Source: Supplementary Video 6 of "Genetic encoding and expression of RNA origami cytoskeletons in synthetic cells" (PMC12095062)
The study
The authors build synthetic cells from giant unilamellar lipid vesicles (GUVs) loaded with a DNA template, T7 RNA polymerase and the pore protein α-haemolysin. Nucleotides (rNTPs) and salts supplied outside can enter through the pores to fuel transcription. The RNA is designed to fold into tiles as it is transcribed, and the tiles to assemble into nanotubes intended as a cytoskeleton mimic. No living cells are involved.

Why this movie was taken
It is a short recording made after 6 h of transcription triggered by rNTPs, to look at the RNA inside the vesicle on a timescale of seconds. Single confocal view of a GUV. Blue/cyan: membrane, labelled with the lipid dye DiD. Orange: RNA origami, reported by DFHBI-1T dye bound to the iSpinach aptamer on the tiles. The tile variant is not stated for this movie; probably iSpi, without the biotin aptamer used for membrane binding. 22 frames, about 1 s apart; printed clock 0 to 21 s. Scale bar 10 µm.

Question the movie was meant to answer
How is the RNA distributed inside the vesicle, and do its position and shape change, or stay the same, over about 20 seconds?

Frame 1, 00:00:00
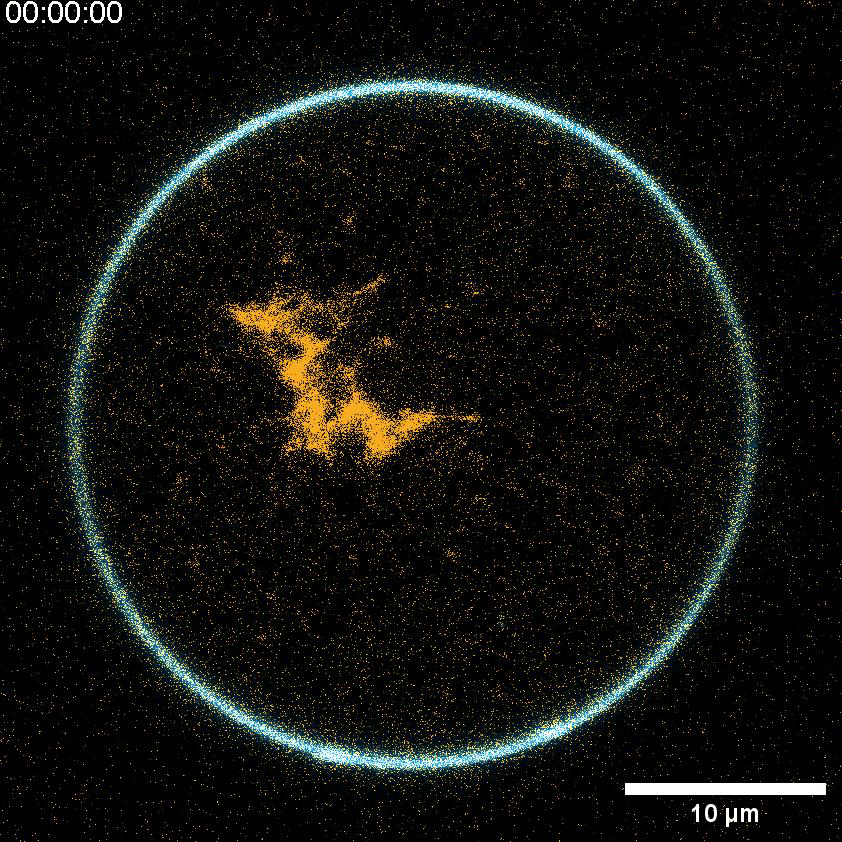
This synthetic cell is a lipid vesicle about 34 µm across that makes its own RNA scaffold. Nucleotides enter through α-haemolysin pores, and T7 RNA polymerase inside copies the DNA template. The transcript is designed to fold into tiles as it emerges, and the tiles to join into nanotubes. DFHBI-1T fluoresces strongly once held by the folded iSpinach aptamer, so its signal reports folded RNA, but not by itself whether the tiles have formed tubes.

After 6 h of transcription, much of the detectable RNA in this optical section is gathered into one irregular, branched assembly about 12 µm long, lying off-centre in the lumen. Its dense, kinked body tapers into thin projections, which suggests bundled or entangled nanotubes, although single tubes are too narrow to resolve and an amorphous aggregate with fibrous edges remains possible. A few small spots and a faint lumenal haze probably represent smaller assemblies or free tiles, though detector noise contributes. The body does not touch the membrane in this plane, as expected if the tiles lack the biotin aptamer, and the vesicle is round, with no visible deformation by the RNA.

The next 20 seconds test whether this assembly holds its shape and place, or drifts, rotates and flexes with thermal motion.

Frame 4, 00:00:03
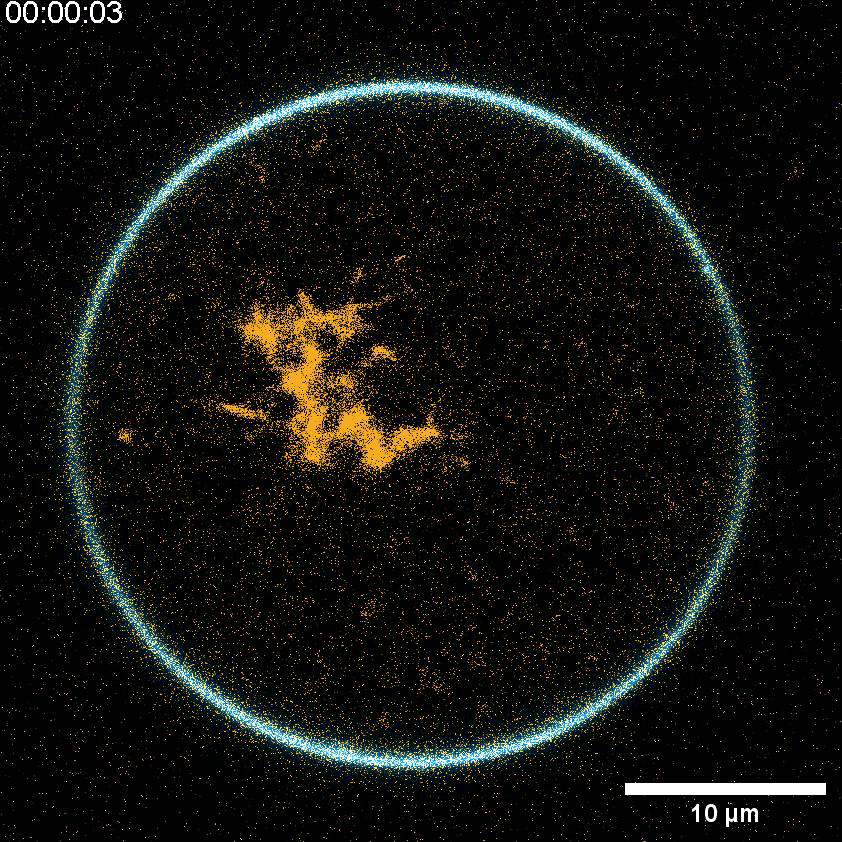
The RNA assembly keeps its overall architecture while its edges move within seconds, as expected of a linked network jostled by thermal motion. The kinked core and its lower bend stay recognisable and shift by only about 0.6–0.7 µm, while the upper arm's end draws in by roughly 1 µm. At 2 s the core looked fuller, with two openings in the upper lobe, then by 3 s resembled its earlier outline, so it probably tilts or bobs through the thin optical section.

The thin parts change faster. The projection from the lower arm fades, and a straight rod about 2.5–3 µm long appears beside the core and changes angle between 2 and 3 s. A second strand, below the core, shows only at 2 s. Such rods favour bundled nanotubes over an amorphous aggregate, and they probably swing into focus, since new synthesis is unlikely to build them this quickly.

A compact spot on the core's inner side looks detached at 0 and 1 s, but at 2 s a curved strand joins it to the core. It is therefore probably part of the network, with a stalk that is usually out of plane. Separate small pieces come and go near the membrane, which stays round.

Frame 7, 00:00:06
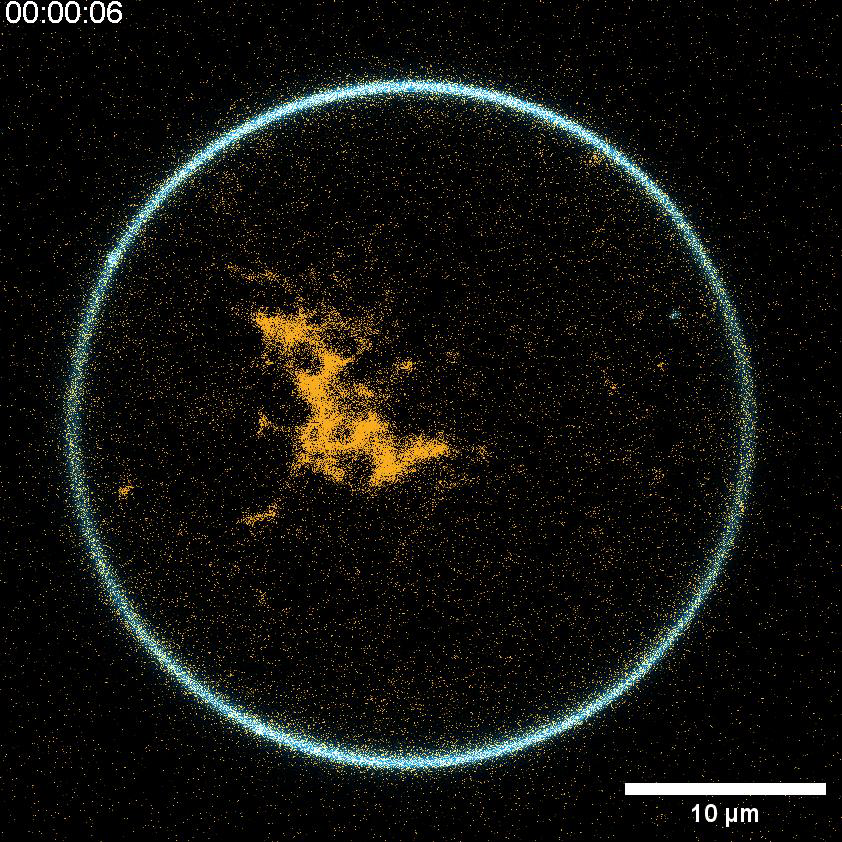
The RNA assembly now drifts as a connected body while its arms keep flexing. Between 3 and 6 s the lower bend, its arm and the upper core move together by roughly 0.9 µm, spread over several frames. Thermal diffusion of a body this size in a watery lumen would give a step of about this size, so no active force is needed, though weak internal flow could contribute.

The interior is an open mesh, with gaps of about 1 µm between dense strands. The upper lobe shows two openings side by side from 4 to 6 s, the inner one ringed most clearly at 5 s. The inner one's far wall dims by 6 s, probably by tilting out of focus.

A thin filament runs continuously from the upper lobe at 5 s. A similar strand lies at a flatter angle at 6 s but across a gap, so it may be the same filament pivoting or another piece. The rod beside the core shortens, and at 5 and 6 s a faint thread seems to join what is left of it to the core, supporting an attachment. Below the core, a curved strand like the one at 2 s is back from 4 to 6 s at changing angles, probably one tethered bundle swinging through focus. The membrane stays round and untouched by the main assembly in this plane.

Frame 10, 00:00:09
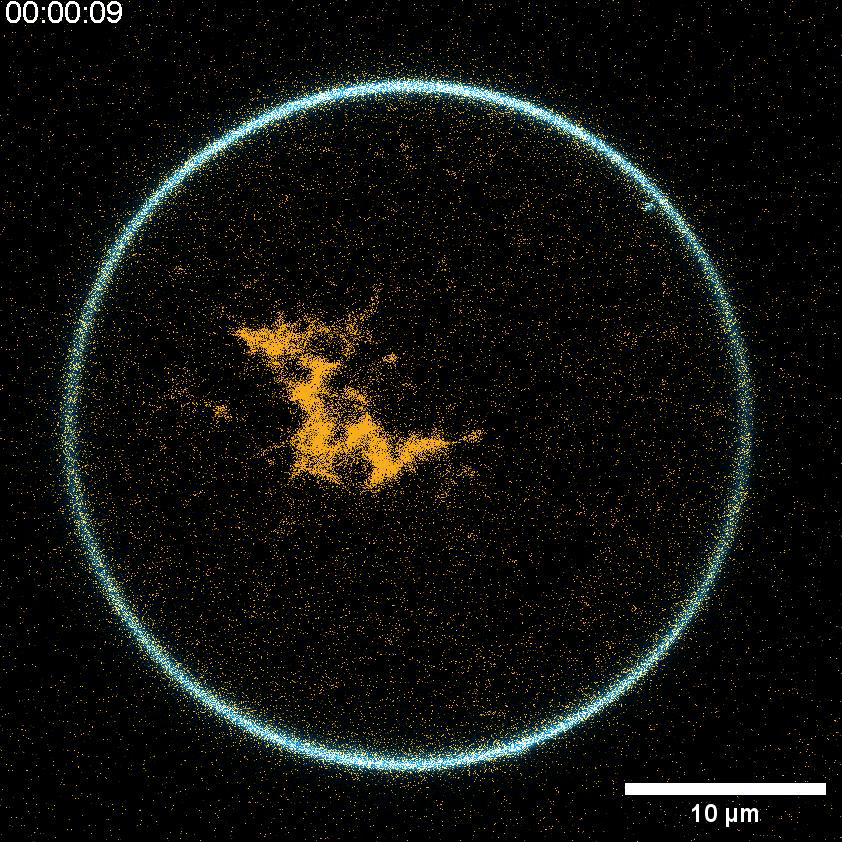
The RNA assembly stays in place while its open mesh flexes and tilts through the focal plane. The lower bend is almost where it was at 6 s, so the earlier drift did not persist, favouring random thermal motion over steady flow or directed transport.

At 7 s the upper arm thins to a single strand and its inner loop disappears, while the lower part stays nearly as bright. By 8 s the broad upper lobe is back with the same two openings side by side, and a strand rises from its far side. RNA could hardly disassemble and rebuild the same pattern this fast, so these parts probably left and re-entered focus. The upper arm's tip lies about 1 µm further outward than at 6 s, and by 9 s a thin filament extends from the lower arm. The thread beside the core has almost gone at 7 s, but a short strand leaves the core at the same place at 8 s, which again favours an attached, swinging bundle.

A DiD-labelled speck, probably a small lipid particle, appears to move about 1–3 µm per second, first toward the membrane and then, by 9 s, along it. That mobility suggests a fluid lumen, with the large RNA network slowed mainly by its size.

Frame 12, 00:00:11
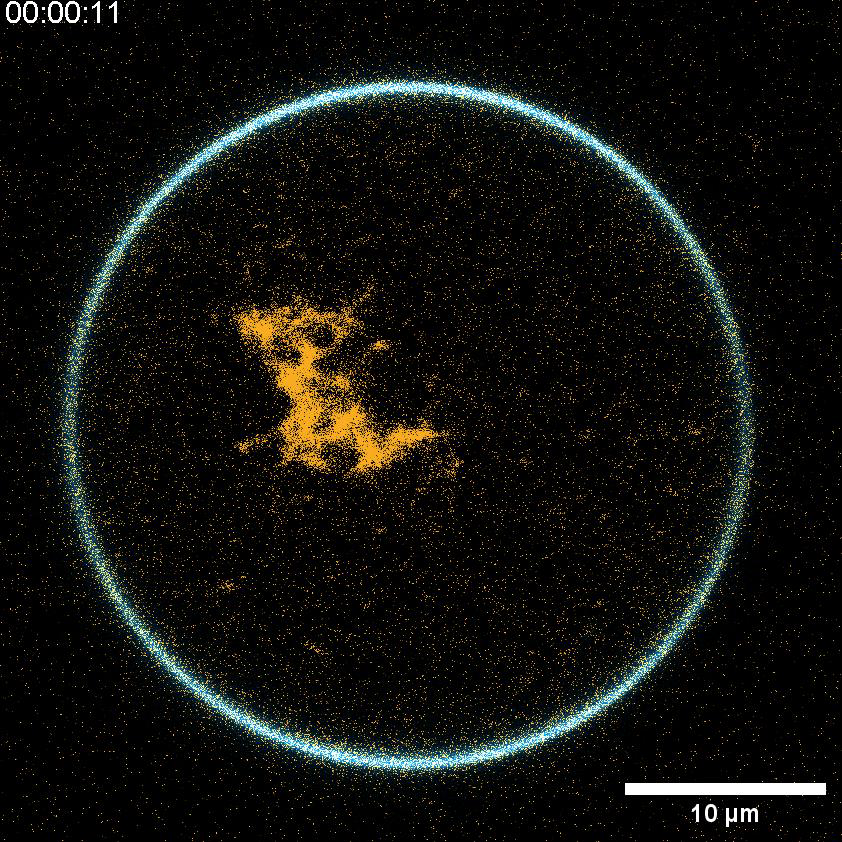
The RNA assembly wanders again as one connected body, and its path looks thermal rather than directed. Over 2 s the core and lower bend both shift by roughly 0.8–0.9 µm, which undoes the earlier drift and returns them to within about 0.3 µm of where they lay at 3 s. The lower bend goes more sideways first and then toward the upper arm while the upper core does the reverse, so the body probably rocked by a few degrees and partly swung back.

The small spot beside the core makes almost the same move, staying about 4 µm from the core as it has since the start. With the strand that joined it to the core at 2 s, this makes attachment through a mostly out-of-plane stalk likely; a free particle that small would be expected to stray.

The upper lobe still holds its two openings, each about 1 µm wide, in the arrangement seen before it tilted away at 7 s, so the mesh has durable openings. Its edges change faster. The filament opposite the lower arm becomes more distinct while the lower arm's tip filament fades. Short strands between the lobe and membrane at 10 s are gone at 11 s, probably mobile nanotube bundles crossing focus.

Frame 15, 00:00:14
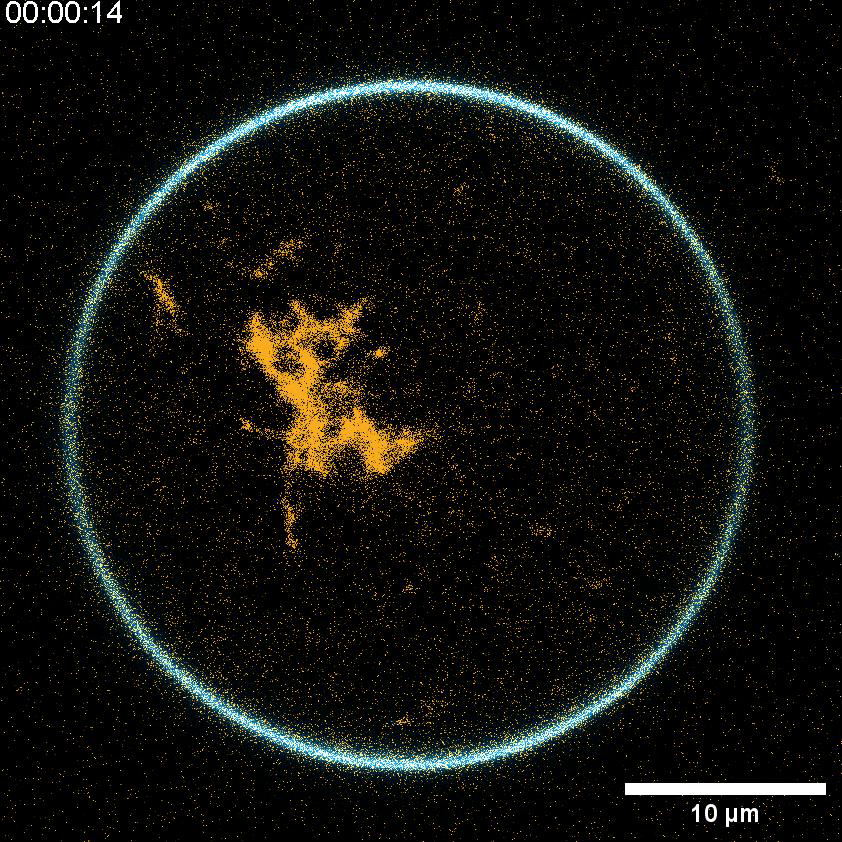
The RNA assembly holds together as one network while its thin strands pivot around it, so the core is stable and its edges are flexible. Its lower bend ends within about 0.4 µm of where it was at 11 s. The upper lobe keeps both of its openings, about 1 µm wide and still side by side, pointing to durable crosslinks or entanglements.

The filament opposite the lower arm keeps its base but swings by roughly 40°, moving its tip about 1 µm. Below the core, a faint slanted strand at 12 s becomes a clear one about 4 µm long at 14 s. A strand has come and gone in this region before, so this one probably rotated into focus rather than grew. The small spot stays about 4 µm from the core, which further supports its attachment.

Two rods about 2.5–3 µm long now appear between the lobe and the membrane. Only faint patches preceded them, so they are probably mobile nanotube bundles drifting into the optical section; whether they are tethered cannot be seen here.

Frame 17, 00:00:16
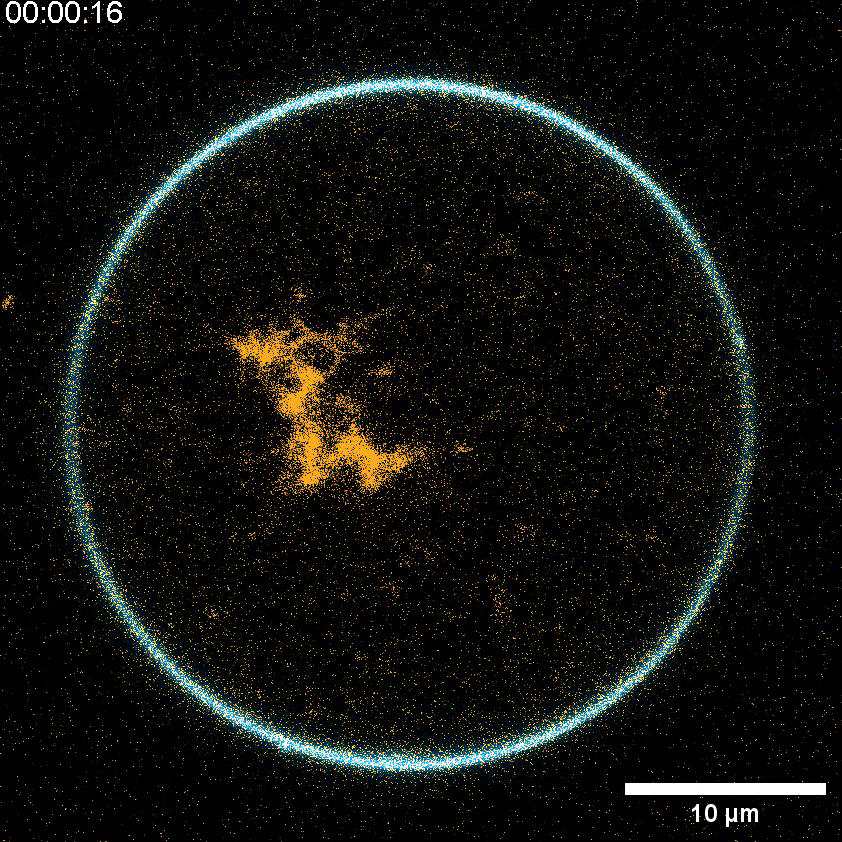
The RNA assembly sags and tilts as one body while its thinner parts leave the optical section, so the change is mostly one of orientation and not loss of RNA. Over 2 s the signal falls by about 30% in the upper part but hardly at all in the lower part. The lower bend shifts by roughly 0.8 µm away from the upper lobe, while the lobe's inner loop moves only about half as far, showing that the network flexes as well as drifts. The inner loop stays recognisable. The outer wall of its neighbour fades between 15 and 16 s as the lobe's tip points further outward, and the core narrows to a beaded neck, probably from tilting, though loosening of the mesh is possible.

The long strand below the core is faint at 15 s and gone at 16 s, and the filament opposite the lower arm follows. The rod nearer the membrane is gone by 15 s and only a faint smear lies near where the other was, fitting mobile bundles.

The small spot dims but moves with the core and lower zigzag, keeping its distance of about 4 µm from the neck. Its growing gap from the loop therefore reflects the lobe bending, not the spot coming loose.

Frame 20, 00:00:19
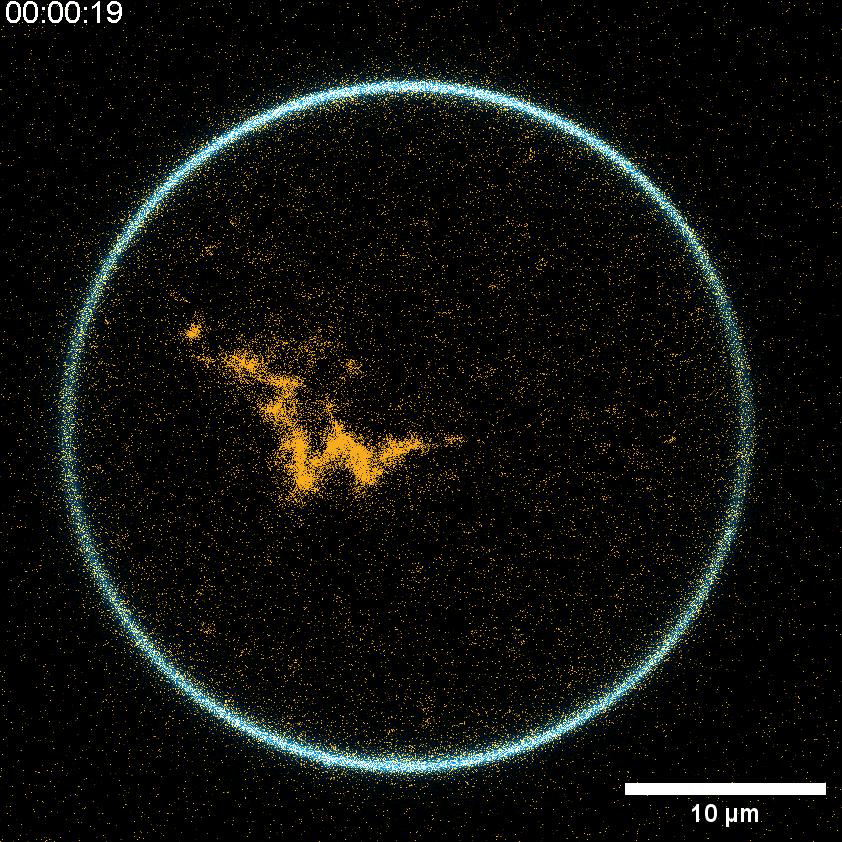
The RNA network now bends around its lower zigzag, so different parts of one connected body move by different amounts. Between 16 and 19 s the zigzag stays within about 0.5 µm of its place and keeps its folds, while the neck above it shifts by roughly 1 µm toward the near membrane. The upper arm becomes a narrow strand pointing that way. A short spur extends from the corner joining the neck at 17 and 18 s and draws back by 19 s.

The lobe's loop is gone by 17 s, and the arm dims at 18 s before partly recovering at 19 s. By 18 s the upper part has lost more than half its signal while the zigzag loses under a tenth and the lumenal haze stays steady. Tilting out of focus explains this better than disassembly or dye bleaching, though the loop may also have changed shape. The filament on the lower arm is continuous at 18 s but interrupted by 19 s, again fitting thermal bending through the focal plane.

The small spot travels with the neck, swinging by roughly 10° around it while staying about 4 µm away, as an attached part of a bending network would. A compact piece beyond the upper arm's tip at 19 s, with a diffuse patch nearby a second earlier, could be a free fragment or part of the arm re-entering focus.

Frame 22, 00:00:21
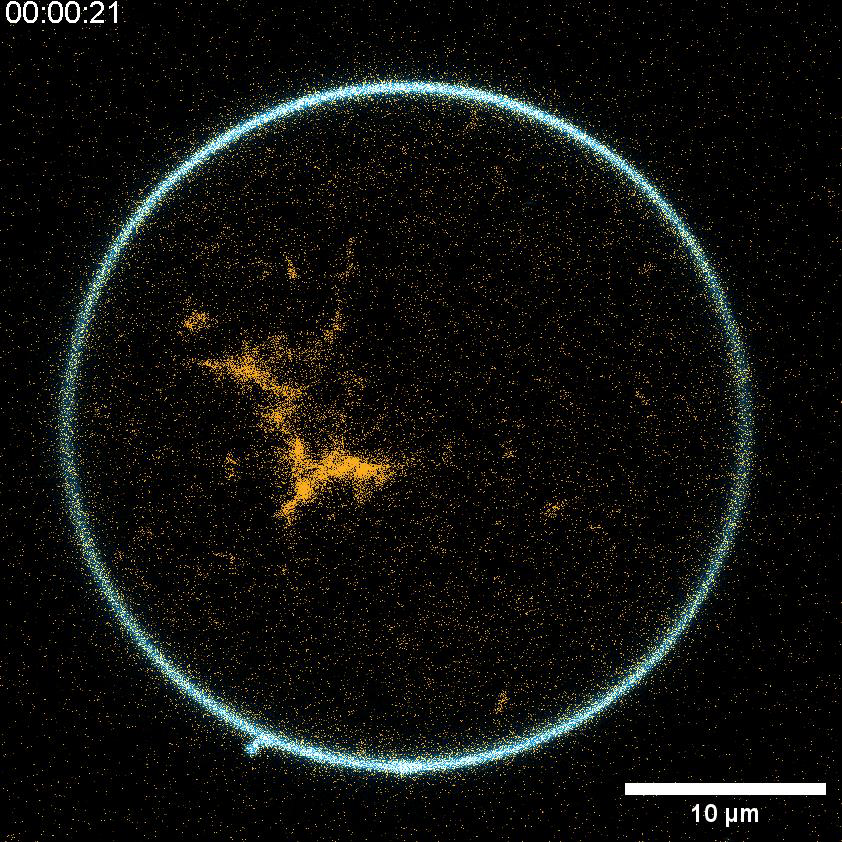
The RNA network refolds its lower zigzag without coming apart, so even its denser strands have some flexibility. Between 19 and 21 s the zigzag's middle peak drops by about 1.4 µm and the folds flatten into a bar, while the neck and upper arm shift by 0.5 µm or less. The spur at the corner joining the neck, seen briefly at 17–18 s, extends again. The opposite arm shortens and its filament disappears, consistent with bending out of focus, perhaps with tilting.

A thin strand rises from the upper lobe at 20 s. By 21 s an interrupted line spans about 5 µm, probably one flexible nanotube bundle, or two pieces lined up by chance. The compact piece stays near the upper arm's tip but across a gap, so its attachment remains unresolved.

A DiD-labelled protrusion appears on the outer face of the membrane at 21 s, with no sign of it a second earlier and far from the main RNA assembly. It is probably a lipid particle arriving from outside or a tubule entering focus; nothing visible suggests RNA pushed it out.

Over 21 s, the RNA remains an off-centre, connected network that drifts and flexes, most simply by thermal motion.

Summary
This synthetic cell takes up nucleotides through α-haemolysin pores, and T7 RNA polymerase copies its DNA template into RNA designed to fold into tiles and then nanotubes. DFHBI-1T bound to iSpinach reports the folded RNA. After 6 h, much of the RNA detected in this section forms one off-centre, branched network about 12 µm long, with rods and filaments that suggest bundled nanotubes.

From 0 to 6 s the network drifts while its arms flex. By 11 s it has come back to within about 0.3 µm of its 3 s position. Two openings about 1 µm wide recur side by side in the upper lobe from the first seconds to about 16 s; the lobe tilts away at 7 s and returns with the same pattern. Thin strands pivot and cross focus. A small spot stays about 4 µm from the core throughout, and a strand visibly joins the two at 2 s, so it is probably tethered. From 16 to 21 s the neck shifts toward the near membrane, the upper arm narrows and the lower zigzag flattens. The neck ends about 2–3 µm from its start, within the range expected for thermal diffusion, although weak flow remains possible. The authors' companion movie of another vesicle shows a similar off-centre network turning and drifting over 13 s, which they attribute to Brownian motion. The membrane stays round, apart from a small protrusion on its outer face at 21 s.

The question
The movie answers this partly. At every time shown, the RNA is uneven: one dominant network lies off-centre and clear of the membrane in this plane, with small separate pieces and a faint lumenal haze (0, 6, 11, 16 and 21 s). Its general location lasts, but position and shape change. Drift is clear from 3 to 6 s and its reversal by 11 s, durable openings up to 16 s, and refolding at 19–21 s. The single plane cannot separate bending from tilting through focus, or exclude contact with the membrane elsewhere. The thinner, dimmer network at the end probably reflects tilt: the upper part dims far more than the lower, and the haze stays steady, which argues against general dye bleaching. Growth since the start of transcription cannot be judged.

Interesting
1. One network dominates this section while smaller rods move separately. Nanotubes may form at few sites, or smaller bundles may collide and entangle. In the authors' companion movie of nanotube assembly, diffuse signal is joined by several small, separate assemblies in one vesicle, which fits more than one starting site. The uneven distribution is clear; its origin is a guess. Time-lapse z-stacks from the start of transcription, with varied template concentration, would separate these routes.

2. The network keeps recognisable openings through some 16 s of drift and tilt, yet bends within 2–3 s, suggesting a soft mesh with durable junctions. I am fairly confident of the flexibility, but not of whether crosslinks or entanglement hold it. Fast volumetric tracking, compared with tile variants that cannot join into tubes, would test this.

3. A compact spot in the RNA channel lies outside the vesicle at 16 s, with only a faint trace about 1 µm away at 17 s. It could be an assembly released by a burst vesicle, or RNA made outside from leaked template and polymerase. Confidence is low: it is one brief spot, and debris could fluoresce. Adding RNase outside, and imaging vesicles without template, would test whether it is RNA.

